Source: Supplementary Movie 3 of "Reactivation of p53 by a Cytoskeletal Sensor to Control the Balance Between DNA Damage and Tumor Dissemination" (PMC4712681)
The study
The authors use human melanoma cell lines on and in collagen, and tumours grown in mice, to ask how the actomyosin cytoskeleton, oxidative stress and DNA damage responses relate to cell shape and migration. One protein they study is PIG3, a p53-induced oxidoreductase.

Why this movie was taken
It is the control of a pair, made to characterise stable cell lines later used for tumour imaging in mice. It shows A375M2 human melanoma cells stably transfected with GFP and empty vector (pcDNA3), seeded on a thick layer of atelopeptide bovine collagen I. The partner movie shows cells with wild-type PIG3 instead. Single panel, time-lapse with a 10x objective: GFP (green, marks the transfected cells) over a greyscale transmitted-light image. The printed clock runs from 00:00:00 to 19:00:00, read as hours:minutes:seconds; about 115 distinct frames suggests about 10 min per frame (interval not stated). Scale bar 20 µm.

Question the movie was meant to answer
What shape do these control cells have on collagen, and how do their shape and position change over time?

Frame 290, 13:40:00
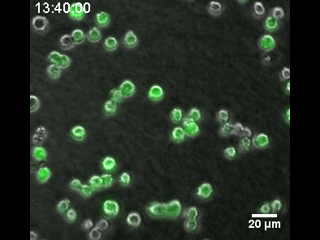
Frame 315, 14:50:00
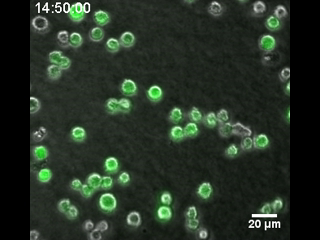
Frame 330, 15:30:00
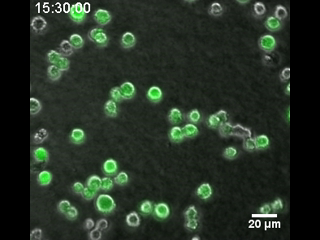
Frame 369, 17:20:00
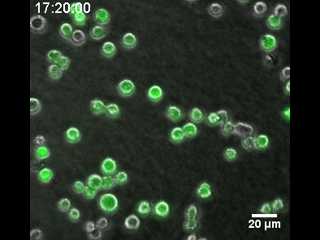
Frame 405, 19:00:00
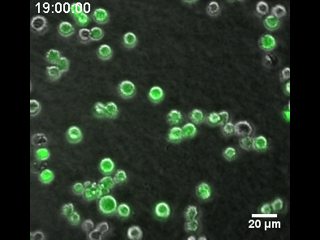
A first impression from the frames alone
A chain cell stays enlarged, smooth and round for about three hours before it fragments. Seen: a chain cell becomes distinctly larger, rounder and smoother between about 14:10 and 14:50 and keeps that form to 17:50. By 18:20 many small GFP-containing bodies lie in its place and they persist at 19:00. Inference: a prolonged mitotic arrest ending in death would explain rounding followed by abrupt breakup, so the earlier reading of plain apoptosis misses the three-hour prelude. The large cell below had a similar smooth round phase (about 05:00-07:40) before its three-way split, so both could be forms of abnormal mitotic exit.

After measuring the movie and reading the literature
Round melanoma cell abruptly breaks into blebs
A control melanoma cell sits enlarged and round for almost four hours and then, within ten minutes, turns into a churning cluster of small bodies, which looks like ordinary programmed cell death; nothing in the movie shows that the cell was stuck in division, but without a DNA or death marker neither point is proven.

What cannot be decided comes first: there is no DNA label, no caspase or annexin reporter, and the movie ends 60 minutes after the event. Mitotic arrest can be neither shown nor excluded.

A375M2 melanoma cells on thick collagen are nearly all round; the paper plots about 90% rounded cells for this control line. A round outline, which would suggest mitosis in a spread cell, therefore says little.

The event is real, in one cell. A middle cell of the lower chain grows from a fitted ring radius of about 4.25 to 5.75 px while 12 other cells change by a median of 3-8%. The number of chain members is unchanged, so it is not two cells read as one. It stays smooth to 17:50 and at 18:00, not 18:20, is a cluster of small bodies. Similarity between images falls from 0.83 or more to 0.28 and stays at or below 0.51 through seven intervals. Twelve of 13 comparison cells stay at 0.72 or above; the thirteenth has isolated dips but is visibly intact.

The round phase alone does not show arrest. One cell is round for all 19 hours without dividing, another for over 13 hours before dividing, and 13 of 13 comparison cells pass the target's round window without breaking up. The target shows no furrow. Two neighbours also enlarged and did not break up.

The partner movie supplies endings. Three of three round PIG3 cells that broke up in this way finished as a shrunken remnant or a faded ghost; the best-followed one churned for about 90 minutes first. That matches the published order of rounding, blebbing, post-apoptotic body and secondary necrosis. The target's 60 minutes of bodies would fall inside such churning.

Three results go against this reading. The best-followed Movie 4 cell did not enlarge before breakup, so the target's enlargement is unexplained. The large cell below broke into about three lobes and was again one round cell by 10:20, so breakup is not always death. And the Movie 4 cells carry PIG3, so their fate is an analogy. A better candidate for failed division followed by death is an unlabelled cell at the left edge, waisted at 6:00-7:00 and granular at 7:20.

The passages read in the paper do not describe these deaths; its annexin V assay gives 2-3% background apoptosis. Verdict: confirmed observation, most likely ordinary apoptosis, cell-cycle stage unknown. A chromatin marker with a caspase reporter would decide it.

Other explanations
1. Prolonged mitotic arrest with death in mitosis, about 20%. FOR: enlargement and smoothing before breakup fit, and the measured Movie 4 death lacked enlargement. AGAINST: roundness is unspecific; no furrow; no compact stage like that of cell W just before elongating (1 cell). Not excludable without chromatin. A better candidate (n = 1) is a GFP-negative cell at the left edge: round to 5:40, furrow-like waist 6:00-7:00, granules at 7:20.
2. Reversible blebbing or failed multi-way division with recovery, about 8%. FOR: the lower large cell broke into about three lobes at 7:50, was one round cell by 10:20 and stayed so to 19:00. AGAINST: many small bodies in the target, like the 3 Movie 4 cells that ended as remnants; 2 of those also re-rounded first, so re-rounding is not recovery.
3. Two overlapping or fused cells, about 2%. AGAINST: chain count unchanged.
4. Focus shift or splice: under 2% for the breakup.
The first reader's parallel with the lower cell is weak: different fragment number and different outcome.

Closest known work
Nearest: PMC6994697 (opened in passages). Label-free time-lapse of dying prostate cells: gradual rounding, blebbing ('dance of death'), post-apoptotic body, secondary necrosis. Same: order of events and endings as in Movie 4. Differs: drug-treated prostate lines; cell area falls, whereas the target enlarged. Left as new: at most that one untreated cell enlarged before blebbing.
PMC10563152 (opened): apoptotic bodies used to time death in Mel526 melanoma; killing by T cells.
PMC8087448 (opened): caspase-cleaved ROCK1 drives apoptotic blebbing; mechanism not tested here.
PMC9520339 (opened) and PMC3006339 (opened): death in mitosis under drugs or RNAi, with the labels this case lacks.
PMC2289843, PMC6721694: search hits only, multipolar division.

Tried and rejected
High-pass texture and bright-maximum counts: missed a visible breakup in Movie 4, not used. One-sided edge radius: too noisy. GFP sum in the fitted disc: rises about 4.6k to 7.5k, but the disc grows and touches neighbours, and GFP is saturated in places, so it cannot tell swelling from added material. Single-interval correlation dips: not specific, cell g dips while intact. First version said Movie 4 repeats the prelude; radius measurement shows the enlargement does not repeat, so this was narrowed and the interpretation changed from 'not supported' to 'cannot tell'.

